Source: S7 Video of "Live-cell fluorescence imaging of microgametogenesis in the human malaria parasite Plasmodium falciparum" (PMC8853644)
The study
The authors set up live widefield imaging (100x oil objective) of P. falciparum male gametocytes (NF54 strain), grown in human red blood cells in culture and activated with ookinete medium containing xanthurenic acid at room temperature. They use it to follow the change from male gametocyte to male gametes, and to test inhibitors of it.

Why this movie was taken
It is part of the basic description of the later part of this process; no inhibitor is mentioned. Panel A, fluorescence: SiR-Tubulin (magenta) labels microtubules, WGA-488 (green) the red blood cell membrane, Vybrant DyeCycle Violet (blue) DNA. Panel B: the corresponding brightfield frames. The caption calls it a maximum intensity projection of 3D time-lapse data. The authors generally alternate fluorescence and brightfield to limit light damage, so A and B may not be simultaneous. 130 frames; frame interval, time after activation and scale are not given in the movie.

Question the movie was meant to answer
What do the parasite and its microtubules do over the period filmed, and what can be seen in fluorescence and in brightfield?

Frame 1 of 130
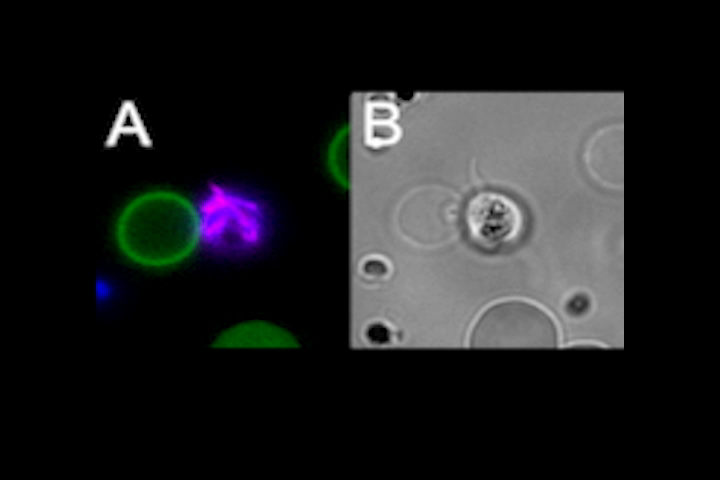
The cell is an activated *P. falciparum* male gametocyte that has reached late microgametogenesis and appears to be starting exflagellation. In the mosquito, a temperature drop and xanthurenic acid trigger this programme. From other work, the parasite rounds up, replicates its genome three times and builds up to eight axonemes directly in its cytoplasm, while it breaks out of its red cell. Each axoneme then beats its way out, in *P. berghei* with its basal body leading and ideally carrying one haploid genome (PMC10719364), to become a motile gamete that seeks a female. This movie tests how those microtubules behave as they leave.

Here SiR-Tubulin labels several thick, curved bundles crossing the round body, as expected for assembled axonemes rather than mitotic spindles. One bundle points outward, and brightfield shows a thin, curved flagellum projecting from the same side, so at least one gamete is emerging. A much fainter, out-of-focus curved line leaves the opposite side of the body and may be a second flagellum. DNA signal overlaps the bundles, but I cannot assign genomes to individual axonemes. The dark granules are probably haemozoin left from haemoglobin digestion.

No WGA-labelled membrane encircles the parasite, which supports completed egress. The attached WGA-ringed cell is pale in brightfield, like a haemoglobin-depleted ghost; it may be the parasite's former host or a neighbour it has stuck to. In *P. falciparum*, most exflagellating males carry no WGA label, though a few stay briefly attached to their ghosts (PMC4194377).

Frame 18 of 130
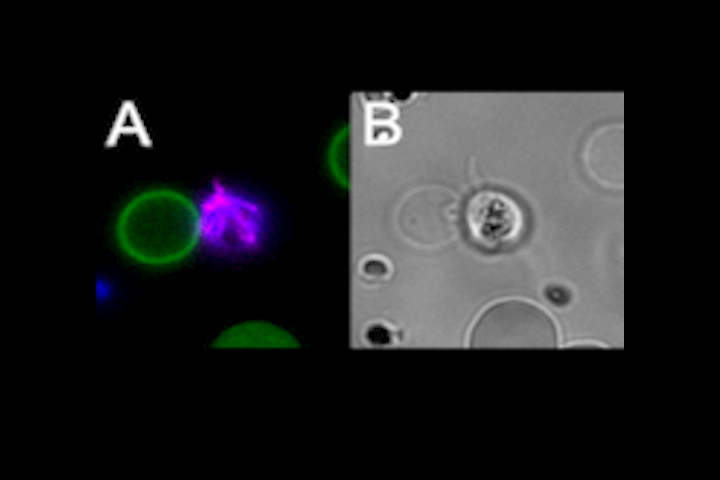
The male gametocyte has made little progress toward releasing a gamete. The clearer emerging flagellum stays anchored to the body and does not clearly lengthen. Its SiR-Tubulin-labelled base holds much the same direction at first, then swings late in the interval to point more directly outward, and in brightfield the free part looks slightly straighter. The attached cell's WGA rim keeps its sharpness meanwhile, so this is movement rather than focus. It could be weak or slow axonemal bending, but passive swaying would look similar, and without a frame interval I cannot judge beat frequency. The faint curved line on the opposite side keeps its course in brightfield, as a stationary second flagellum out of focus would, but it carries no visible tubulin signal here.

Inside the body, the axoneme bundles shift only slightly and remain crossed and curved, so most of them are still retained. The haemozoin granules also hold their arrangement. In vigorous exflagellation, beating axonemes typically shake the whole cell and churn this pigment, so force generation here is probably low, either before full activation or in a stalled cell.

The flagellum reaches farther in brightfield than its tubulin signal does, probably because a single thin axoneme is dim beside the overlapping bundles. The DNA signal stays with the body, with no visible genome export.

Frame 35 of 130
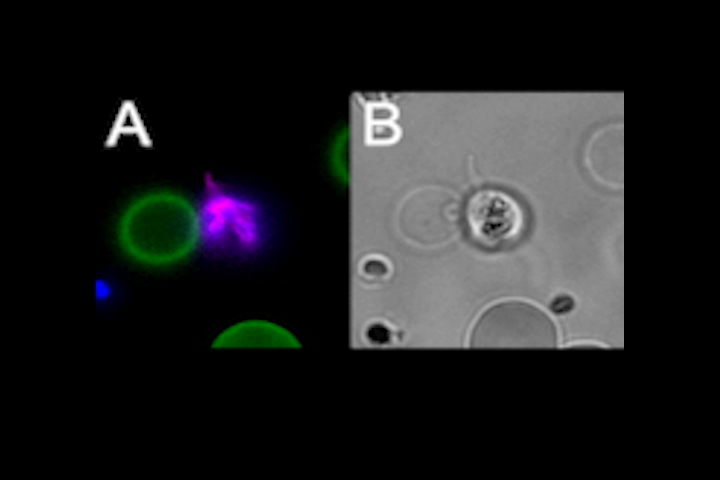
The gametocyte is still held at partial emergence, with most axonemes inside. The SiR-Tubulin-labelled part of the clearer flagellum becomes longer and better separated from the body, mostly by frame 27, then tilts back and forth slightly. This could be a little more axoneme sliding out. However, the gain comes just as the attached cell's WGA rim softens and a neighbouring red cell brightens, and brightfield shows a flagellum of nearly constant length, so focus bringing more of an already extended axoneme into view is more likely. The tilting fits weak bending or passive sway, not a vigorous beat. On the opposite side of the body, the faint curved line in brightfield now looks like a broad, defocused filament, probably a second flagellum lying at another height.

Inside, the bundles look like arms diverging from a bright zone near the first flagellum's base. Axonemes may share an exit region there, or overlap in the image could look the same. In *P. berghei* the basal body leaves first (PMC10719364), so the emerging axoneme's basal body would be at its free tip, and the bright zone need not be a basal-body cluster. The haemozoin stays unchurned, again arguing against strong internal beating. The projecting axoneme shows no clear DNA signal, so there is still no sign of a genome leaving with it.

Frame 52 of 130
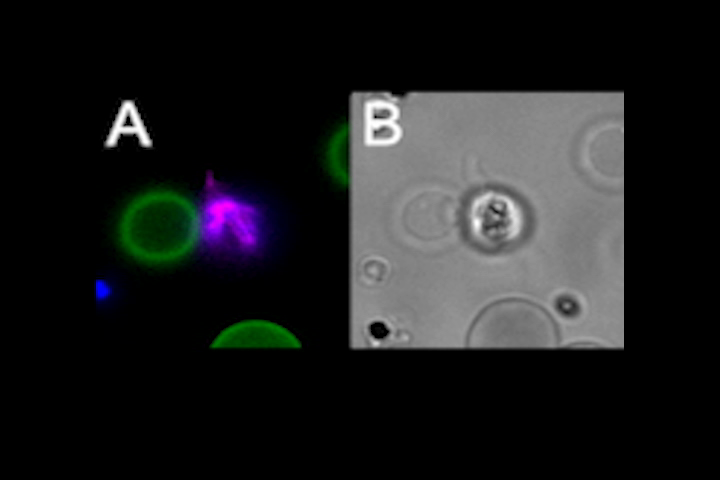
The male gametocyte remains paused at partial emergence, with its clearer flagellum anchored to the body and most axonemes retained. The SiR-Tubulin-labelled base of that flagellum tilts slightly and ends more upright, without lasting elongation, and its brightfield length and curve stay steady through frame 49. The fainter filament on the opposite side also keeps its place. The internal bundles keep their diverging arrangement, and DNA signal shows no visible export.

The haemozoin keeps its pattern through frame 49. Its abrupt change at frames 51 to 52 coincides with a brightfield focus shift affecting all the cells, while the tubulin pattern hardly changes, so it is not evidence that axonemes have begun churning the cytoplasm.

Nearby, a loose particle tumbles, and a tiny granule shifts about inside the pale red cell, probably by Brownian motion. That granule's mobility fits a fluid, haemoglobin-depleted ghost. Such thermal motion could also account for the flagellum's small sway, whereas the parasite's pigment is probably held by crowded cytoplasm and axonemes. Whether the axonemes are not yet activated or have stalled remains unresolved.

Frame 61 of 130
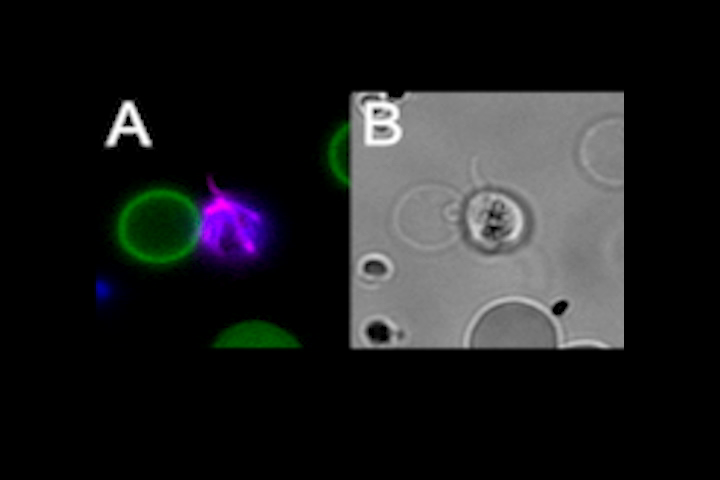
The male gametocyte is still paused at partial emergence, with its flagella anchored to the body and no gamete released. The SiR-Tubulin-labelled base of the first flagellum becomes clearer from about frame 57 and leans slightly toward the pale red cell. The attached cell's WGA rim sharpens at the same time, so a change of focus explains the clearer view better than new outgrowth does. The flagellum's brightfield length is much the same as before. The curved filament on the opposite side also shows better in brightfield, still broad and without visible tubulin signal.

Inside, the retained axoneme bundles resolve into separate arms fanning out from a bright zone at the first flagellum's base. This strengthens the earlier suggestion that they converge there, although without a basal-body marker I cannot say what holds them together. DNA signal fills much of the space between the arms but leaves a gap near the lower haemozoin, and none is evident along the flagellum.

By frame 61, brightfield focus has recovered and the haemozoin again appears as dark granules, supporting the view that its earlier change was optical. A small round body, possibly a membrane vesicle, is clearer at the contact between the two cells.

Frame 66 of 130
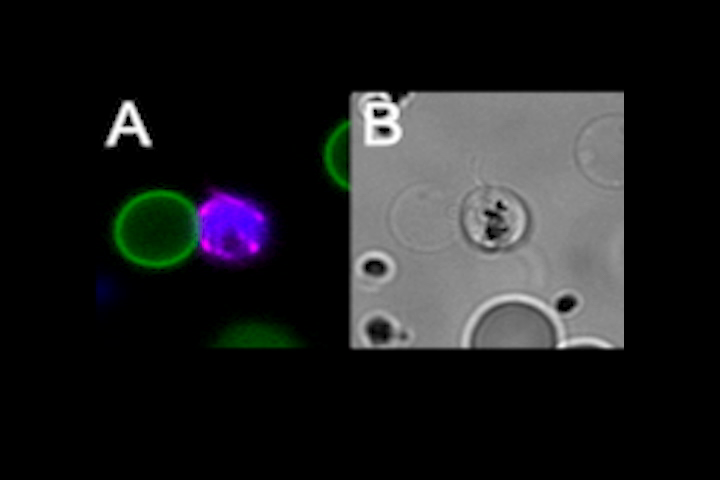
The male gametocyte shows no convincing step toward gamete release. The interval instead gives a different optical level through it: the WGA rims, the neighbouring red cell and the brightfield pigment all change focus together, so the first flagellum's shrinking SiR-Tubulin signal is not evidence of retraction. Its brightfield outline persists, turning into a faint double line from frame 64. The filament on the opposite side shows the same kind of broad, dark-edged outline, so the doubling is probably a thin flagellum out of focus rather than an extra one.

At this level, the retained axonemes appear mainly as bright spots and short segments around the cell edge, with DNA signal filling the interior. This suggests that they curve around a central, probably still undivided DNA mass, with the spots being axonemes seen nearly end-on. It fits the band of axonemes coiled around the single nucleus that electron microscopy shows in *P. berghei* (PMC10719364). A gap in the DNA signal roughly matches the lower haemozoin clump, perhaps where pigment excludes the nucleus.

The fan-like convergence noted earlier may therefore partly reflect axonemes crossing one surface of the cell, so a shared anchoring site is less secure.

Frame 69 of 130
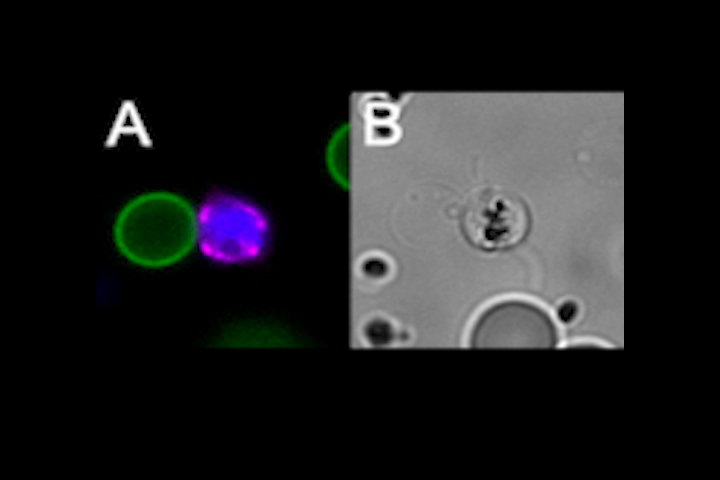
The male gametocyte still holds its axonemes and releases no gamete; the interval mostly passes through a slightly different optical level of the same cell. The SiR-Tubulin segment along the first flagellum's side softens and breaks up, while bright spots persist at much the same places around the periphery. Stable spots that outlast the change in focus support axonemes coiled around the cell edge, seen partly end-on, rather than axonemes sliding or beating. DNA signal stays central, and its gap beside the lower haemozoin remains, as expected if pigment excludes the nucleus.

In brightfield the first flagellum remains a faint double line, with nothing to separate it into two filaments, so defocus is still the simpler reading. The curved filament on the opposite side becomes a little clearer, on the course it has followed since the start. It is probably another emerged flagellum, but it still lacks visible SiR-Tubulin signal, so a membrane edge or ghost rim is also possible. The haemozoin remains unchurned, so there is still no sign of strong axonemal force.

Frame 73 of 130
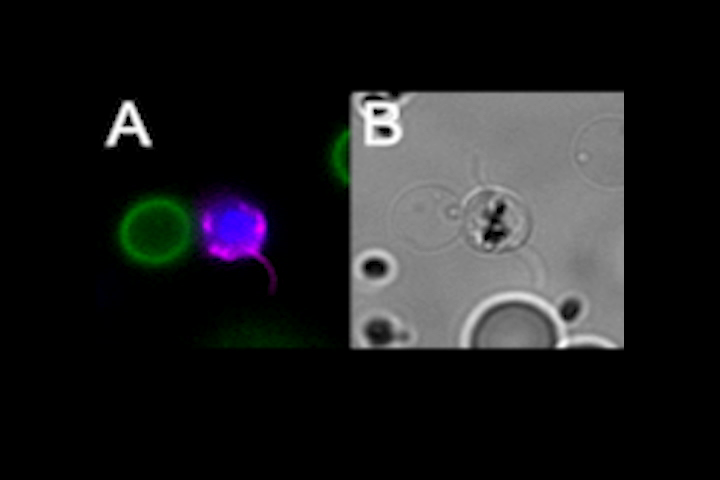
The male gametocyte has at least two emerged axonemes, projecting from roughly opposite sides. The faint curved brightfield line noted earlier now carries SiR-Tubulin along the same path, so it is a microtubule-containing flagellum rather than a membrane edge or ghost rim. Its tubulin signal first appears faintly at frame 70, is clear by 71 and then holds its shape. Because brightfield already showed it, and the attached cell's WGA rim shrinks and blurs as focus moves toward another level, this is a flagellum coming into view rather than a sudden burst of outgrowth.

Its base joins a bright peripheral tubulin bundle, which fits an axoneme coiled around the cell edge and partly extruded, with its rear still held in the body. The DNA signal looks rounder and more compact, probably a different section through the same central mass, and none is evident along this flagellum. The haemozoin is not churned, so exflagellation appears partial and forceful beating is still not apparent.

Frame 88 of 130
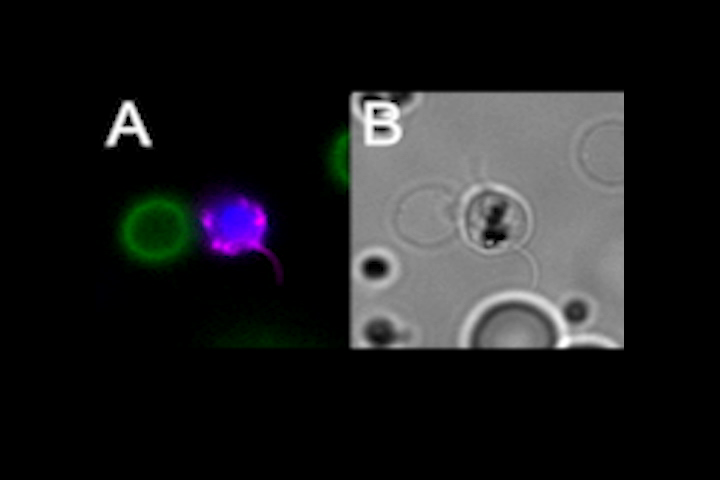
The male gametocyte keeps both flagella attached and releases no gamete, but the more recently revealed one now seems to move on its own. Its SiR-Tubulin signal fades and becomes patchy around frames 78 to 83, then returns as a continuous line at 85, so the microtubules did not depolymerise. The axoneme spots at the cell edge and the attached cell's WGA rim change little meanwhile, so the flagellum probably tilted out of the imaged depth or blurred as it moved, although a small focus change remains possible. It returns angled slightly farther outward, with a shallower curve and no convincing gain in length. Weak bending or passive sway would fit.

The body still gives no sign of strong axonemal force: the peripheral tubulin spots and haemozoin keep their arrangement, and DNA stays as a compact central mass with none evident along the flagellum. Its genome therefore still appears to be retained. The opposite flagellum persists only as a faint, defocused brightfield outline.

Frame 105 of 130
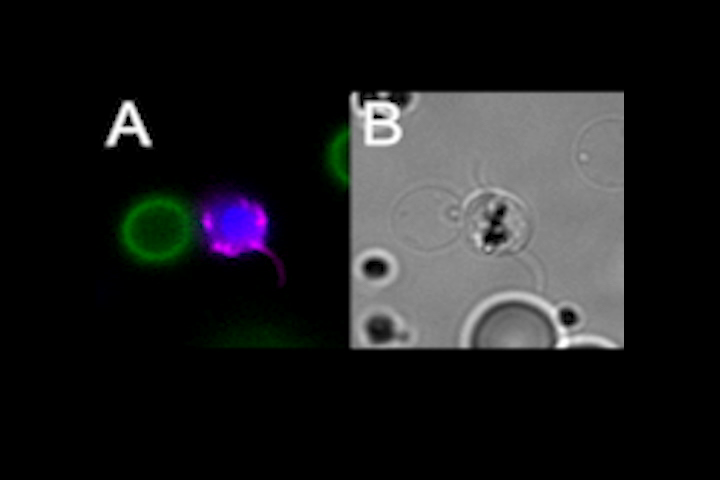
The male gametocyte remains at partial exflagellation, with two axonemes protruding from roughly opposite sides and no gamete freed. The labelled flagellum now makes its clearest movement: having drifted outward, it reaches its widest angle around frames 92 to 96, then swings back by 101 to 103, an excursion of about a sixth of the body's width. Its SiR-Tubulin signal dims to frame 94 and recovers by 96 while the peripheral axoneme spots stay bright and the attached cell's WGA rim is steady, so the free part probably tilts out of focus as it swings. Its tip curls a little more at 102, but its length holds. A swing this small and slow fits weak bending or passive sway, not a propagating beat.

Around frames 97 to 99, the peripheral spots near the flagellum's base merge into an arc continuous with it, then separate again as the WGA rim refocuses. This strengthens the idea that the emerging axoneme's rear is still wrapped around the cell edge. DNA remains a compact central mass, with none evident along the flagellum.

In brightfield this flagellum is a sharp single line for most of the interval while the opposite one is a blurred pair, so the two probably lie at different heights. The haemozoin is still not visibly churned.

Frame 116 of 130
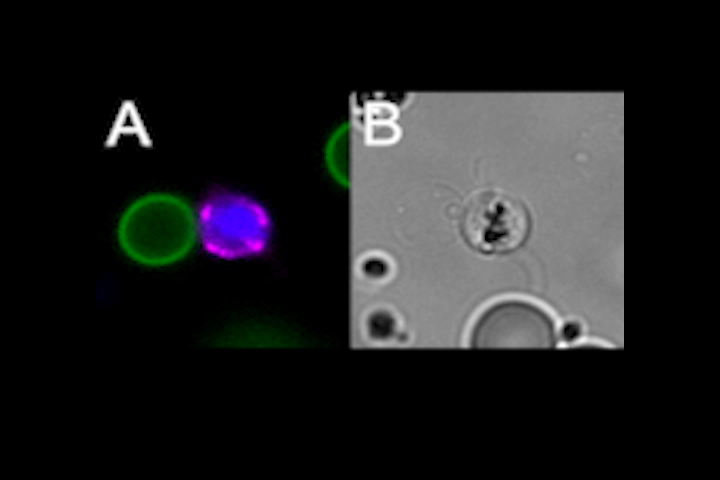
The male gametocyte stays at partial emergence, with both flagella attached and no gamete freed. The labelled flagellum's SiR-Tubulin dims by frames 106 to 109 while the WGA rim of the attached cell barely changes, so slight movement of the free part still fits. It returns at 110 to 111 at much the same length and curve, then nearly vanishes at 116. This last loss coincides with sharper WGA rims, and the flagellum persists faintly in brightfield, so focus, not retraction or depolymerisation, explains it.

The new optical level cuts through more of the body, where retained axonemes line up as a nearly continuous peripheral band, strong support for their coiling beneath the surface. The broader DNA area, with a shallow gap near the lower haemozoin, resembles the section around frame 69 and need not mean nuclear expansion. Haemozoin is unchurned. The curved brightfield line beside the contact vesicle runs along the attached ghost's faint outline, so it is ghost rim rather than a third flagellum.

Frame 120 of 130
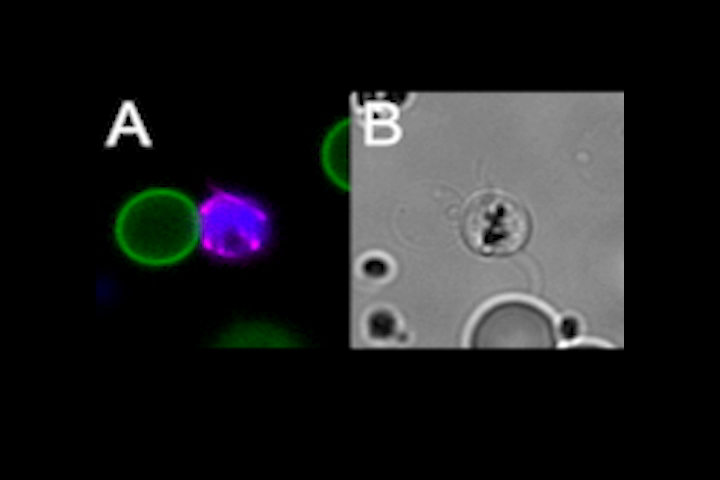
The male gametocyte still holds both flagella and frees no gamete. As focus moves steadily through the cell, it shows that the first flagellum is anchored much like the second. Between frames 117 and 120 a long SiR-Tubulin bundle sharpens along the cell edge and runs into a short spike at that flagellum's base. This axoneme therefore probably also has its rear wrapped beneath the surface, with only its front part extruded. The attached cell's WGA rim widens in step and the flagellum was already visible in brightfield, so this is not new outgrowth. The body now looks much as it did around frame 66, so the axonemes have held their arrangement in between.

The opposite flagellum loses its tubulin signal but persists in brightfield. The lower axoneme band resolves into separate spots, and the DNA gap over the lower haemozoin deepens, as expected for a section level with the pigment. Haemozoin stays unchurned, and DNA stays in the body. The ghost's outline is still visible beside the contact vesicle, with no third flagellum.

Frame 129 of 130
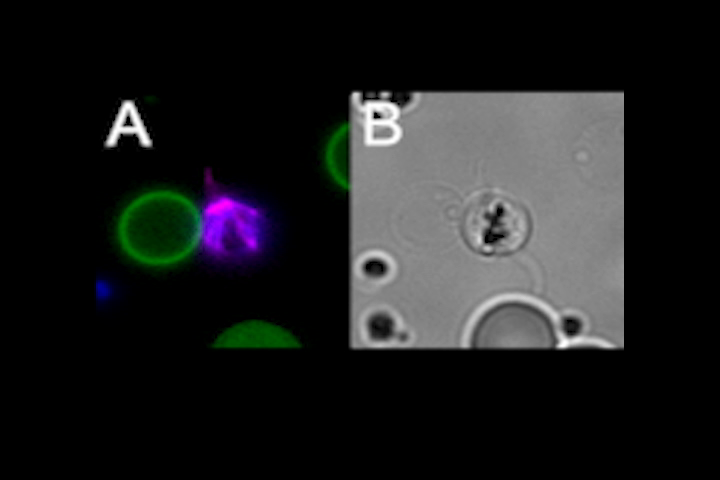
The male gametocyte ends this interval with its flagella still attached and no gamete freed, and its axonemes are arranged much as they were early on. The SiR-Tubulin spike on the first flagellum lengthens steadily and turns more upright by frame 129. Meanwhile the attached cell's WGA rim narrows and the lower red cell's WGA signal brightens, so this is focus passing to another level, not outgrowth. The flagellum's brightfield outline and the brightfield halos barely change, so the fluorescence and brightfield views are no longer showing the same level.

Inside, the peripheral tubulin spots extend into arms that fan from the bright zone at the flagellum's base. Together with the preceding frames, this retraces in reverse the passage from fan to peripheral spots seen between frames 61 and 69. Spots and arms are therefore probably parts of the same axonemes, arching over one face of the cell and turning down its edge. The fan's return argues for a stable arrangement, although a shared anchor remains unproven. DNA stays in the body, excluded around the unchurned haemozoin. Axonemes have assembled and partly emerged, but forceful beating and genome export are not seen.

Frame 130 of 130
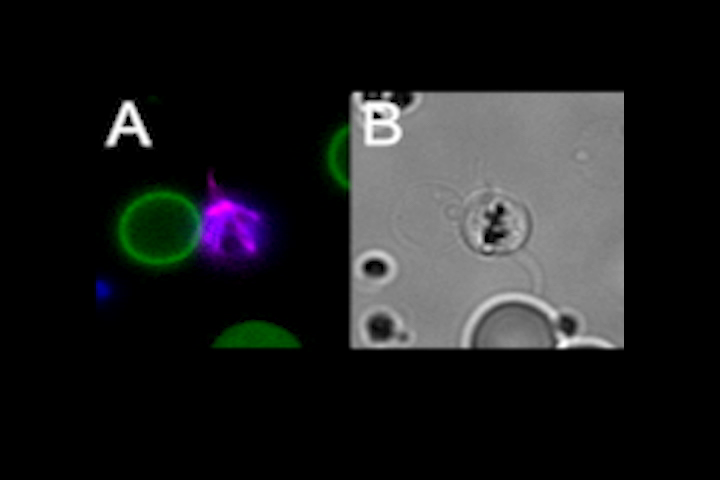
The male gametocyte does not measurably advance in this last step: both flagella stay attached and no gamete is freed. The first flagellum's SiR-Tubulin spike curves slightly differently but gains no length, which fits slight bending or passive sway. The retained axonemes look a little crisper as diverging arms, closely matching the fan at frame 61, with no sign of sliding. The haemozoin is unchurned, and DNA signal remains in the body around it.

Without a frame interval, the movie may cover only a short time, so it shows partial emergence without forceful beating, not a proven arrest. Axoneme assembly and partial extrusion have evidently occurred without visible genome export. What limits release is a guess: weak axonemal motor activity, failure to free the axonemes' rear ends from the body, or light or dye stress could each contribute.

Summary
An activated male gametocyte builds axonemes in its cytoplasm, then uses their beating to extrude motile gametes, ideally each with one haploid genome (known from other work). This movie shows an intermediate state: partial emergence without visible gamete release. Two flagella, on roughly opposite sides, are already out at frame 1. One is clear from the start. The other is only a faint, defocused line in brightfield until focus reaches it and its SiR-Tubulin becomes clear at 71–73, so it came into view rather than growing suddenly. The other axonemes stay inside, fanning over one face of the cell (frames 1, 52, 130) and curving around its edge beside central DNA (73, 116). The passage from fan to edge (61–73) is retraced in reverse at 115–130 as focus returns, so this is probably one stable architecture, not a cycle of rearrangement. The flagella sway or bend weakly, with no convincing gain in length; the largest excursion, by the second flagellum, is about a sixth of the body's width (out by 92–96, back by 101–103). The haemozoin is never visibly churned, and no DNA is evident along either flagellum. Without a frame interval, arrest cannot be told from a short observation.

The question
The movie answers it partly. Fluorescence shows retained axonemes in the body (frames 1, 52, 130), peripheral bundles around the DNA (73, 116), one axoneme continuous from cell edge to free flagellum (73), and no WGA-labelled membrane around the parasite. Brightfield shows both flagella throughout, each sharp when the other is blurred, as well as the haemozoin, the pale attached red cell and the contact vesicle. Panel A loses a flagellum that panel B still shows at 116. The movie does not show the onset of emergence, vigorous beating or gamete detachment, unlike the study's exflagellation movies (S8, S10, S15), where long flagella bend strongly. Focus changes, different levels in the two panels (clearest after 116) and missing timing make elongation and beat frequency unmeasurable. Shifting focus also suggests that panel A is not a full-depth projection in every frame.

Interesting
First, two axonemes protrude from roughly opposite sides while their rears seem wrapped inside (frames 73, 120, 129). Separate exit sites are fairly certain; the wrapping is probable, and fits the band of axonemes coiled around the nucleus in *P. berghei* (PMC10719364). Separate exits could mean that axonemes emerge independently. Fast volumetric imaging with basal-body and axoneme-tip markers would test this.

Second, neither flagellum shows DNA, which remains in the body throughout. In *P. berghei* the basal body leaves first and brings axoneme and haploid nucleus with it, the nucleus coiled tightly around the axoneme (PMC10719364), so some DNA might be expected near an emerging axoneme. Genome entry may come late or fail in these axonemes, or a thin genome may be too dim to see. Confidence is moderate for retention of the bulk DNA, but low for the flagella. Brighter DNA labelling with kinetochore and basal-body markers, followed until detachment, would distinguish these.

Third, the attached red cell keeps its WGA rim but looks haemoglobin-depleted, with a small round body at the contact. It could be the former host: in *P. falciparum*, new male gametes were still transiently associated with a ghost in 5 of 30 activations (PMC4194377), and in *P. berghei* membrane vesicles linger beside the residual gametocyte (PMC5824807). But another pale cell lies unattached nearby, so confidence is low. Imaging from before egress, with host-membrane and haemoglobin markers, would identify it and the vesicle's origin.

